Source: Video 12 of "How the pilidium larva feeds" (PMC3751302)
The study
The authors use high-speed video of pilidium larvae, the planktonic larvae of nemertean worms, held in place and offered small single-celled algae, to study how they feed. Larval parts named in the paper include the apical tuft, anterior and posterior lobes, two lateral lappets with a ciliated band along their margins, and a buccal funnel between the lappets leading to the stomach.

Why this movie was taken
It is an extended clip of one of six low-magnification feeding sequences. It shows a four-week-old, lab-reared Micrura alaskensis larva held by suction on a glass capillary (dark, at right); the paper says larvae are held by the apical tuft. The food is cultured cryptomonad algae, normally Rhodomonas lens. Single greyscale transmitted-light panel; no fluorescent marker, printed clock or scale bar. Recorded at 500 frames per second (2 ms per recorded frame), played at 30 (about 16x slow motion); the file seems to repeat each distinct frame about five times.

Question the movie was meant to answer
How do the larva's body and the algal cells near it move over time, and what becomes of individual cells?

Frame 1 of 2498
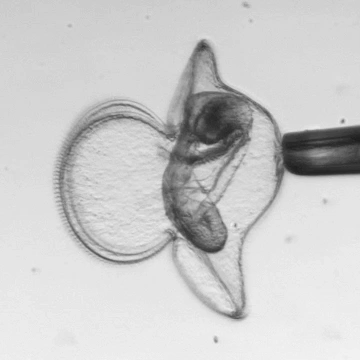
This pilidium is a gelatinous larva built around a blind gut. Held at its apical end, it turns its oral side away from the capillary, extending two lateral lappets that overlap in this side view, with the pointed anterior and posterior lobes to either side. Between the lappets, a buccal funnel leads toward the stomach. That is probably the dark-filled sac near one lobe, which would make that lobe posterior; the smaller hollow oval near the other is probably juvenile tissue, perhaps a cephalic disc. Thin strands crossing the clear interior look like muscle.

In pilidia, beating cilia on the lobe and lappet margins draw in water both for swimming and for feeding, while muscles can reshape the lappets and lobes. Tethering removes most of the swimming, so the movie can test whether cilia alone deliver algae or the body also responds to arriving cells, and whether each alga is swallowed or lost.

At the start the larva seems relaxed and open: its lappets are broad and rounded, and cilia form a comb-like fringe along their margins. Small dark specks, probably algae, are scattered in the surrounding water, but none is clearly visible between the lappets. One still frame cannot show the beat or the current.

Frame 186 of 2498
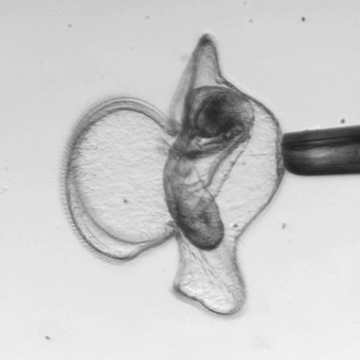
The larva switches from holding still to a sudden, local muscular response, just after an alga slips past the edge of one lobe. For most of the interval its outline hardly changed, while specks streamed past the lobes and at least one was carried by without being taken. Then an alga cleared the oral edge of the lobe farthest from the stomach (probably anterior). About 10 ms later that lobe's margin began to flare, and by the current frame it had opened into a broad, wrinkled hood. The neighbouring lappet edges buckled inward and the lappets drew toward the body.

The alga's path shows what the flare does. As the lobe opens, the alga first speeds up, then turns toward the lappets, crosses the buckled edge and rushes inward. At its fastest it covers five or six of its own lengths in 2 ms, far beyond flagellar swimming, and it is already slowing over the lappets. Water drawn in by the opening space is the likeliest carrier, with cilia as helpers. The short delay suggests that the larva senses the cell at the lobe's ciliated edge, but contact is not resolved. Nothing has been swallowed.

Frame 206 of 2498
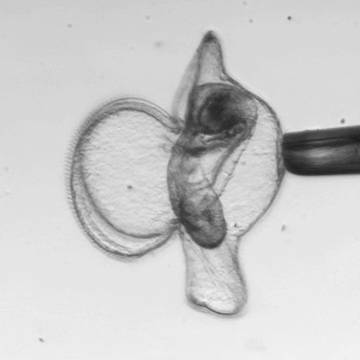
The larva is already relaxing from its response, so the lobe flare is brief, ending within hundredths of a second rather than being a lasting posture. Over roughly 8 ms the probable anterior lobe narrows from a broad hood to a blunter column, and the buckled lappet edge beside it smooths into a convex curve. The lappets, gut and opposite lobe also move slightly toward the held apex, probably through muscle tension or elastic recoil of the gelatinous body.

The alga stays over the lappets and can now be followed. It travels from the flared lobe toward the stomach end, covering most of the distance early and then slowing as the flare subsides. A free cell near the capillary keeps drifting at a fairly steady pace in a different direction. This suggests the alga is between the lappets, carried by a fading inflow that the flare helped create, although cilia may also contribute. It has not entered the buccal funnel.

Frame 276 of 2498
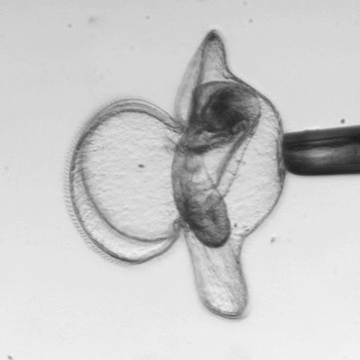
The larva closes its flare but keeps its body drawn in, while the alga keeps travelling, so the lobe movement is not the only thing carrying the cell. Over about 28 ms the probable anterior lobe relaxes from a blunt column with a wrinkled rim into a smooth, slender finger, and the adjoining lappet margin bulges outward again. The lappets nevertheless stay shorter toward the oral side than before the response, and the juvenile tissue and lobe keep moving toward the held apex. The flare is therefore over but the rest posture has not returned. An apical muscle that joins the apical organ to the oesophagus in this species (PMC5655816) could pull this way.

The alga, still over the lappets, advances toward the stomach end and slightly inward, slowing gradually. It covers about four of its own lengths, too fast for flagellar swimming, so water must be carrying it. Cilia along the lappets are the likeliest source, perhaps helped by flow as the body reshapes. Free cells outside move on other courses, which supports the alga being between the lappets. It remains short of the buccal funnel.

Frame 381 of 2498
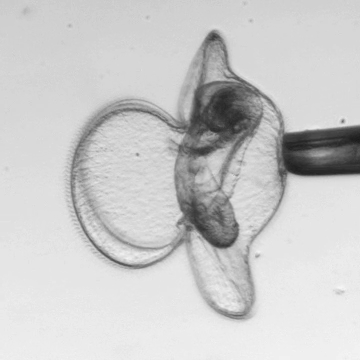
The larva keeps drawing its anterior side toward the apex, and the current holding its alga has weakened, so the cell lingers between the lappets instead of being swallowed. Over these 42 ms the probable anterior lobe and the juvenile tissue swing apically beyond where they lay before the response, so this is not yet a return to the open posture. The slow, smooth change fits sustained muscle tone after the flare, or slow elastic adjustment, better than a new rapid contraction.

The ciliary beat along the oral lappet margin becomes uneven. The waves that normally travel along the fringe come almost to rest twice, each time for roughly 10 ms, and run again between. Such brief arrests would weaken the outflow at the rim while a cell is inside, though their purpose is a guess.

The alga creeps about two of its own lengths toward the stomach end and now slightly toward the lappet margin, away from the funnel. Its rounder outline probably means it has turned. Outside, one free cell approaches the anterior lobe from the apical side and another particle streams away orally, so flow elsewhere continues.

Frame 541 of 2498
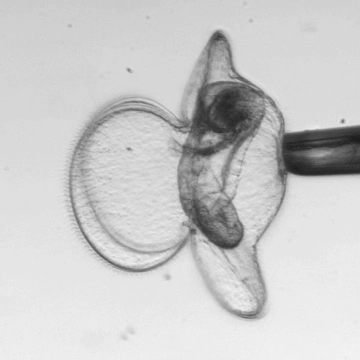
The larva reaches its most withdrawn posture and makes no new capture movement, so its alga stays in the lappet space without moving toward the gut. Over these 64 ms the probable anterior lobe and juvenile tissue swing still farther apically, the gut and opposite lobe shift slightly the same way, and the lappet margins spread only a little. Sustained tension, perhaps in dome or apical muscle, explains a continuing departure from the starting posture better than recoil toward it.

The alga moves only about one or two of its own lengths, mostly toward the lappet rim, while switching between round and elongated profiles as it turns. At this slower pace its own swimming could contribute alongside residual flow, and without a renewed inward current it might escape. Waves along the oral lappet fringe also slow to less than half their earlier rate, which fits the weak flow around the cell.

Outside, cells still stream briskly in the oral direction past both lobes, so other cilia keep pumping. Another cell appears outside the lappets near the stomach-end lobe, but the larva does not visibly respond.

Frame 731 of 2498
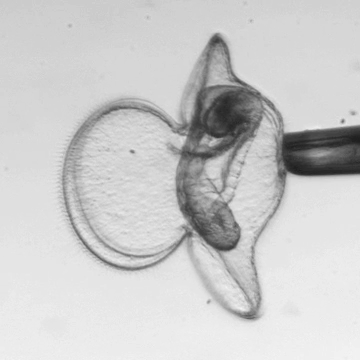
The larva begins to extend back from its withdrawn posture, and its alga reverses course before reaching the lappet rim. Over about 76 ms both overlapping lappet edges extend orally, while the probable anterior lobe and juvenile tissue swing back orally and the lobe narrows at its tip. The gut moves slightly toward that lobe. Without the speed or wrinkling of the flare, this is probably muscle relaxing and the gelatinous body regaining its shape.

The alga first creeps outward, nearly stalls, then turns inward and slightly toward the anterior lobe, gathering speed over roughly its own length. Because the lappets move the opposite way, it is not merely carried with them. Waves along the oral lappet fringe are slow during the stall and quicken as the alga turns, so a reviving ciliary current is a likely cause, although the fringe waves and the inflow could simply share a trigger. Escape looks less imminent, but the cell remains well short of the gut.

Outside, other algae stream orally past the stomach-end lobe. One appears at the anterior lobe's oral edge and drifts away slowly, without provoking a flare.

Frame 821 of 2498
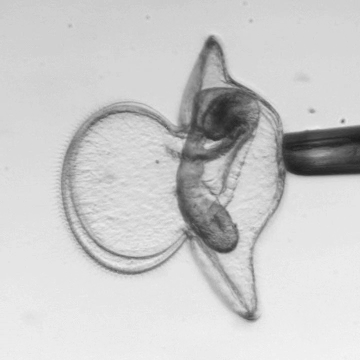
The larva now draws its alga back toward the body, as the renewed inward current strengthens. Over about 36 ms the cell travels roughly five of its own lengths toward the gut, slowly at first, then much faster in the last third. This is far too fast for flagellar swimming. A blurred particle over the lappets moves the opposite way, probably outside them, so the inflow seems confined to the lappet space.

No new flare accompanies it: the lappets bulge slightly anteriorly, the probable anterior lobe narrows and the other lobe swings slightly orally. Waves along the oral lappet fringe now run fast again, and cilia lining the lappets or the entrance to the buccal funnel are the likeliest engine, with gentle reshaping as a possible aid. In this species each lappet carries an inner ciliary band that beats opposite to the outer one (PMC5655816), but it is not resolved here.

The free cell at the anterior lobe's oral edge also accelerates, carried away from the larva until it leaves view, probably by marginal cilia. The captive cell is near the funnel, but not visibly swallowed.

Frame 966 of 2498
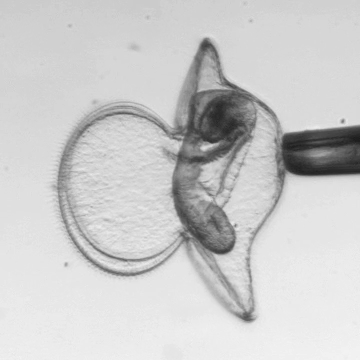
The larva takes its alga into the buccal funnel, about 310 ms after the cell passed the lobe edge that then flared. The alga keeps moving toward the body for about 15 ms, nearly stalls for about 12 ms beside the cilia-edged ridge at the lappet base, then passes the oral margin of the internal tissue. It does not end there: within a few milliseconds a dark streak of its size shows inside that tissue, moves steadily inward, and by the current frame reaches the tissue's inner edge, beside the clear wedge that leads to the stomach. That wedge, bounded by the ridge on one side and a slender wall on the other, is probably the funnel cavity, and the ridge probably one of its ciliated ridges.

The unbroken course makes capture much likelier than a cell passing in front or behind. No flare or sharp contraction accompanies it, and gut, lobes and lappets only shift slowly in the oral direction, so cilia of the funnel and ridges are the likely engine.

Meanwhile other particles sweep orally past the stomach-end lobe, and the blurred one over the lappets leaves beyond the rim, confirming that it was outside.

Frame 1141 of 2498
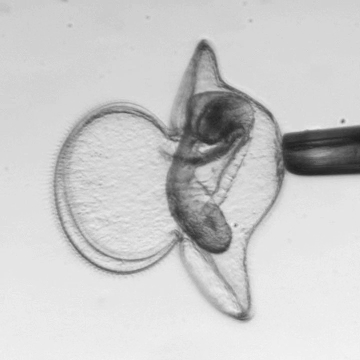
The larva moves its first alga through the funnel while its body extends back toward its earlier posture. In the first few milliseconds the cell leaves the inner edge of the oral tissue and enters the clear wedge between the ciliated ridge and the slender wall. It then creeps about two of its own lengths toward the narrow apical end, where the stomach opens, slowing as it goes. It moves apically while gut, lappets and juvenile tissue shift orally, so it is not riding on the tissue. Ridge cilia are the likeliest carrier, and the slow pace suggests that it is handled with care or resists, though neither is shown.

Over these 70 ms the gut, lappets and both lobes drift orally while the apical surface stays against the capillary, so the body lengthens. The probable anterior lobe broadens gently, without wrinkling. Relaxing muscle and elastic recoil are likely causes, since ciliary thrust should oppose this stretch.

Outside, marginal cilia probably keep pumping: one cell emerges from the oral side of the stomach-end lobe and streams away, and others leave beyond the lappets. None provokes a response.

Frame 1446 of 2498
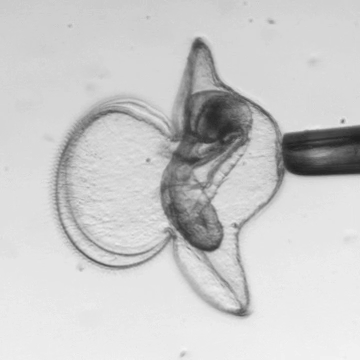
The larva probably finishes handling its first alga, then makes a second rapid muscular response, this time on the stomach-end side. Early in the interval the alga creeps up against the ciliated ridge and is lost near the narrow apical end of the funnel, at the stomach entrance. It is not seen again here, so it was probably swallowed, although the dark stomach would hide its arrival.

For most of the remaining interval the body barely moves. Then a cell shows at the base of the stomach-end lobe, beside its notch with the lappet. About 8 ms later the lappet margins beside it start to buckle and separate, and over the next 6 ms gut and juvenile tissue shift orally, the body wall at the base of the probable anterior lobe draws inward, and pale gaps change beside the ridge. Muscle is the likeliest cause at this speed.

The cell can be followed through this: it crosses the lappet edge as that edge lifts, then sweeps several of its own lengths in a few milliseconds to lie over the lappets near the gut. As in the first response, arrival came first, and opening the space probably drew the cell in.

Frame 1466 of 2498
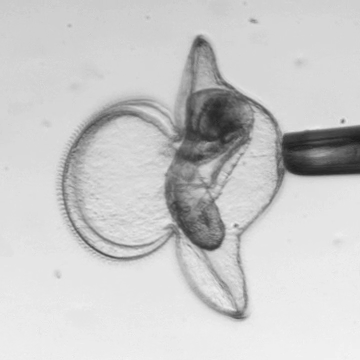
The larva's second response turns into a pull toward the apex while its alga runs on to the funnel mouth, so capture resembles the first event mirrored onto the stomach end. Over about 8 ms the alga crosses four or five of its own lengths, away from the stomach-end lobe, then more directly toward the body. It loses some speed after its rush across the lappet edge but does not linger as the first cell did. By the current frame it merges with the dark oral margin of the internal tissue. Swimming cannot explain this speed, and outside cells stream orally, which supports it lying between the lappets.

Meanwhile the lappets, gut and juvenile tissue move toward the held apex, and the pale gaps beside the ciliated ridge narrow. The tissue moves much less than the alga, so inward water flow must carry it, perhaps started by the opening of the lappets and sustained by cilia. The alga may be entering the funnel or passing over or under the tissue; swallowing remains unproven.

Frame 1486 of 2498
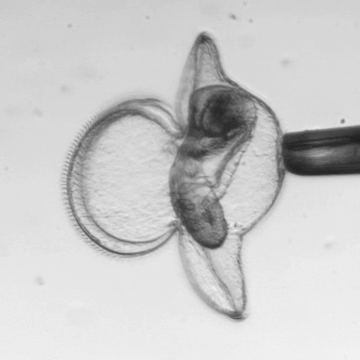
The larva takes its second alga past the oral margin of the funnel, while its body keeps drawing toward the held apex. For a few milliseconds the cell shows as a dark streak just inside that margin, moving inward, and then fades in the dense tissue. It does not reappear between the lappets. This repeats the first alga's entry and makes the funnel the likeliest destination, but swallowing is not visible yet.

Lappets, gut and juvenile tissue move apically together while the apex stays put, so the dome shortens and the earlier oral shift is reversed. The body wall at the base of the probable anterior lobe eases slightly outward. Both lappet outlines stay smooth, so no second buckling accompanies the alga's entry.

The cilia along the oral lappet margin now stand out as an almost still comb instead of travelling waves, sliding only slightly with the shrinking margin. The outer band therefore probably pauses there for around 10-20 ms just as the cell enters, which would reduce outflow at the rim. Outside cells still stream orally, carried by cilia elsewhere or by flow that has not yet died away.

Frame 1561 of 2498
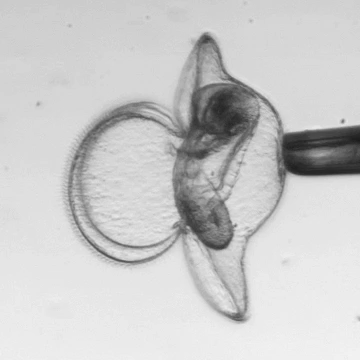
The larva passes its second alga into the funnel cavity, with the food not yet in the stomach. Within about 6-10 ms a dark speck the size of an alga emerges from the inner edge of the oral tissue, on the course the cell took when it faded, and enters the clear wedge below the ciliated ridge. It then creeps one or two of its own lengths toward the slender wall and the stomach end, while an outside cell streams orally many times faster. The continuous route in and the slow movement inside strongly support capture, and the ridge and wall cilia probably carry it.

At the same time pale gaps reopen between the ridge and the stomach, so the ridge or stomach entrance is probably changing shape, perhaps by muscle. Gut and lobes keep easing apically, and the body wall near the probable anterior lobe bulges outward. The body is now withdrawn beyond where it lay before this response, as it was after the first capture, which points to sustained tension rather than recoil alone.

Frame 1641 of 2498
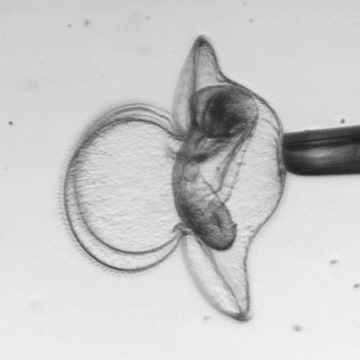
The larva holds its probable captured alga inside the body while its lappets slowly reopen. Over about 32 ms the dark speck near the ridge leading to the gut creeps only one or two of its own lengths, apically and toward that ridge. Over much of the same interval, an outside cell leaving the stomach-end lobe travels many times farther orally. That contrast supports a sheltered position, probably in the buccal funnel, where cilia or gentle wall movement could nudge the cell along. It has not visibly reached the stomach, and an alga at another depth is still possible.

The lappets spread smoothly, mostly orally and toward the probable anterior lobe. The gut tilts slightly orally as the juvenile tissue eases apically, and the pale gaps beside the gut narrow again. Relaxing muscle and elastic recoil are the likely causes.

Several cells approach the anterior lobe from its apical side and one appears at its oral edge, yet no flare follows, so passing cells do not always trigger a response.

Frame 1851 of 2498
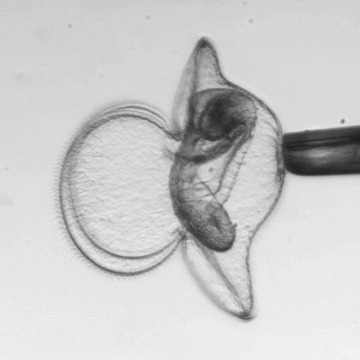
The larva nearly delivers its second alga to the stomach, but a cell then breaks back out of the funnel's narrow end. In the first 18 ms the alga runs up beside the ciliated ridge and disappears where ridge and wall converge, near the stomach entrance. For about 60 ms nothing is seen there. Then, within about 2 ms, a cell of the same size shoots about two of its own lengths back into the clear wedge, against the direction of transport, and slows sharply. Cilia would not reverse so abruptly for one cell, so this is probably an escape jump by the alga itself; in another larva of this study a held Rhodomonas darts back from the stomach end in the same way. It is probably the second alga, less likely the first. The pale gaps beside the ridge widen around this time, so the funnel wall is moving too and might have expelled it.

The lappets spread orally for about the first 55 ms, then level off, without another flare. Outside, two algae approach the anterior lobe together, accelerate past its tip and sweep away orally, probably in the marginal ciliary current.

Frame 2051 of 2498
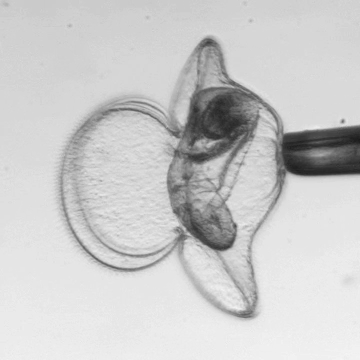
The larva regains control of the escaped cell and slowly draws it back through the funnel, with no third capture movement. For about the first 12 ms the cell coasts on outward, about one and a half of its own lengths, and stops near the strands at the oral side of the wedge. It then turns and creeps apically for the rest of the interval, a little over its own length, becoming fainter at the end. The slow, steady return fits ciliary transport after the jump was spent. It has not reached the stomach.

Over these 80 ms the pale gaps beside the ciliated ridge widen, a darker fold becomes distinct along the oral margin of the internal tissue, and that tissue bulges slightly into the lappet space. Muscle in the funnel wall probably drives this. The small lappet fold that had flattened curls up again, and the body stays withdrawn toward the apex.

Outside, one cell streams orally past the stomach-end side, slowing as it leaves, as expected if marginal cilia drive a current that weakens with distance. It triggers no flare.

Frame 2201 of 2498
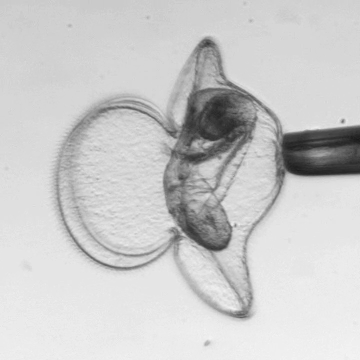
The larva brings the escaped alga back to the stomach end of the funnel, and its body starts to extend again. Over the interval the cell climbs from the middle of the clear wedge to the ciliated ridge, then slides along the ridge toward the narrow end, two or three of its own lengths in all. By the current frame it lies close to where ridge and wall converge. Its course follows the first pass of the second alga, so ridge cilia probably carry it.

For about 40 ms the body barely shifts. Over the last 20 ms lappets, gut, juvenile tissue and the probable anterior lobe move orally while the apex stays put. There is no flare or buckling, and the movement takes the larva out of its withdrawn posture, like the long extension after the first capture, so relaxation is likelier than a third response.

Outside, an alga approaches the anterior lobe from the apical side, speeds up near the tip and continues orally, uncaptured, so marginal cilia probably carry it past. A dark speck beside the juvenile tissue stays fixed as that tissue slides away, so it is separate from the travelling alga.

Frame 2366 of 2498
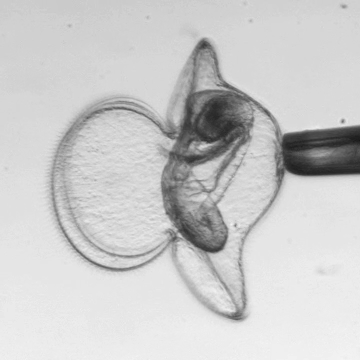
The larva probably swallows the alga that had broken free, and then keeps extending, with no new capture movement. Within about the first 8 ms the cell slips into the narrow angle between ciliated ridge and wall, at the stomach entrance, and vanishes. It does not dart back in this interval. The sphincter known to separate funnel and stomach in pilidia (PMC3014920) may have closed behind it, but neither the sphincter nor arrival in the dark stomach is visible.

Over about 66 ms the lappets, gut, juvenile tissue and both lobes keep drifting orally while the apical surface stays against the capillary. The lappets extend a little farther than the gut, and the probable anterior lobe narrows slightly as it swings orally. Relaxing muscle and elastic recoil are likely causes, as after the first capture. Within the oral margin of the internal tissue a dark fold gives way to a paler, rounded outline much larger than an alga, so the funnel wall is probably unfolding.

Outside, one cell appears oral to the stomach-end lobe and streams away beyond view within about 30 ms. It triggers no flare, so it is lost as food.

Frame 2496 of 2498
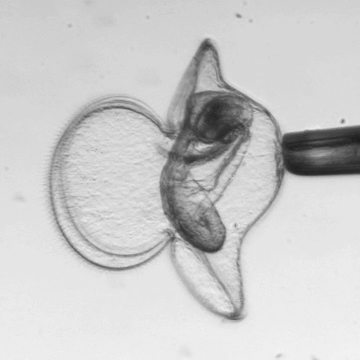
The larva ends the clip open and nearly still, with no cell left in view in its funnel. Over about 52 ms the probable anterior lobe and juvenile tissue ease orally and the lappets extend only slightly, completing the return from the withdrawn posture, while the stomach-end lobe tip swings a little apically. The two ends moving in opposite directions suggests a slight tilt on the tether or slow changes in muscle tone as well as lengthening.

Outside, an alga approaches the stomach-end lobe from the apical side, speeding up as it nears and passes beyond the tip. A blurred particle nears the anterior lobe too. Marginal cilia probably keep this current running, but neither lobe flares.

Across the movie, two algae each reached a lobe or lappet edge just before it reshaped, were drawn between the lappets, and were followed on through the funnel to the stomach entrance. One cell broke back and was returned. The body drew toward the apex after each capture and extended again later. Most other cells were carried past. Arrival inside the stomach was never seen.

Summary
The pilidium captures single algae by combining a steady ciliary current with brief, local muscular reshaping, then moves them through its funnel. Over about 1.0 s of real time, most algae were swept orally past the lobes. At about 50 ms one alga cleared the edge of the probable anterior lobe. About 10 ms later that lobe flared into a hood, and the alga turned and rushed over the lappet edge. It lingered between the lappets, turned back at about 240 ms, and passed the oral margin of the funnel at about 365 ms. It reappeared in the funnel cavity near 390 ms and was lost at the stomach entrance near 480 ms.

At about 565 ms a second alga reached the notch beside the stomach-end lobe. The lappet margins lifted there about 8 ms later and it shot in, entering the funnel near 590 ms and reaching the stomach entrance near 675 ms. At about 735 ms a cell, probably the same one, jumped back into the funnel; it was slowly returned and lost at the entrance near 885 ms. After each capture the body drew toward the apex, then extended again. Muscle is inferred, not measured.

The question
The movie answers most of it. Lobe or lappet reshaping follows the arrival of two algae (frames 131-186 and 1411-1446), while most outside cells stream past and trigger nothing. Both captured cells can be followed between the lappets, through the oral margin of the funnel and along its cavity (frames 186-1211 for the first; 1441-1686 for the second). The jump back and return occupy frames 1841-2215. Each cell disappears where the ciliated ridge meets the opposite wall, so swallowing is likely, but the dark stomach hides arrival, and which alga jumped back cannot be proven.

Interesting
1. The larva reshaped different sides in the two events, each about 10 ms after an alga reached that edge. This suggests local sensing and local muscle control. I am fairly sure of side and order, less sure of contact. Touching single lobes with algae or inert beads while imaging muscle calcium would test it.

2. The waves of cilia along the oral lappet margin paused: twice while the first alga was slowing between the lappets, and once as the second entered the funnel. They ran slowly while the first alga lingered and quickened as it turned inward. Pausing the outer band may reduce outflow while a cell is inside. I am fairly sure of the pauses, unsure of their effect. Tracer beads at the rim, filmed with the cilia in focus, would test it.

3. An alga jumped about two of its own lengths back from the stomach entrance in about 2 ms, then was carried in again. Capture may therefore include a contest in the funnel between the alga's escape and the larva's cilia. I am sure of the motion, fairly sure that the alga drove it. Comparing live algae with killed cells or beads would test it.

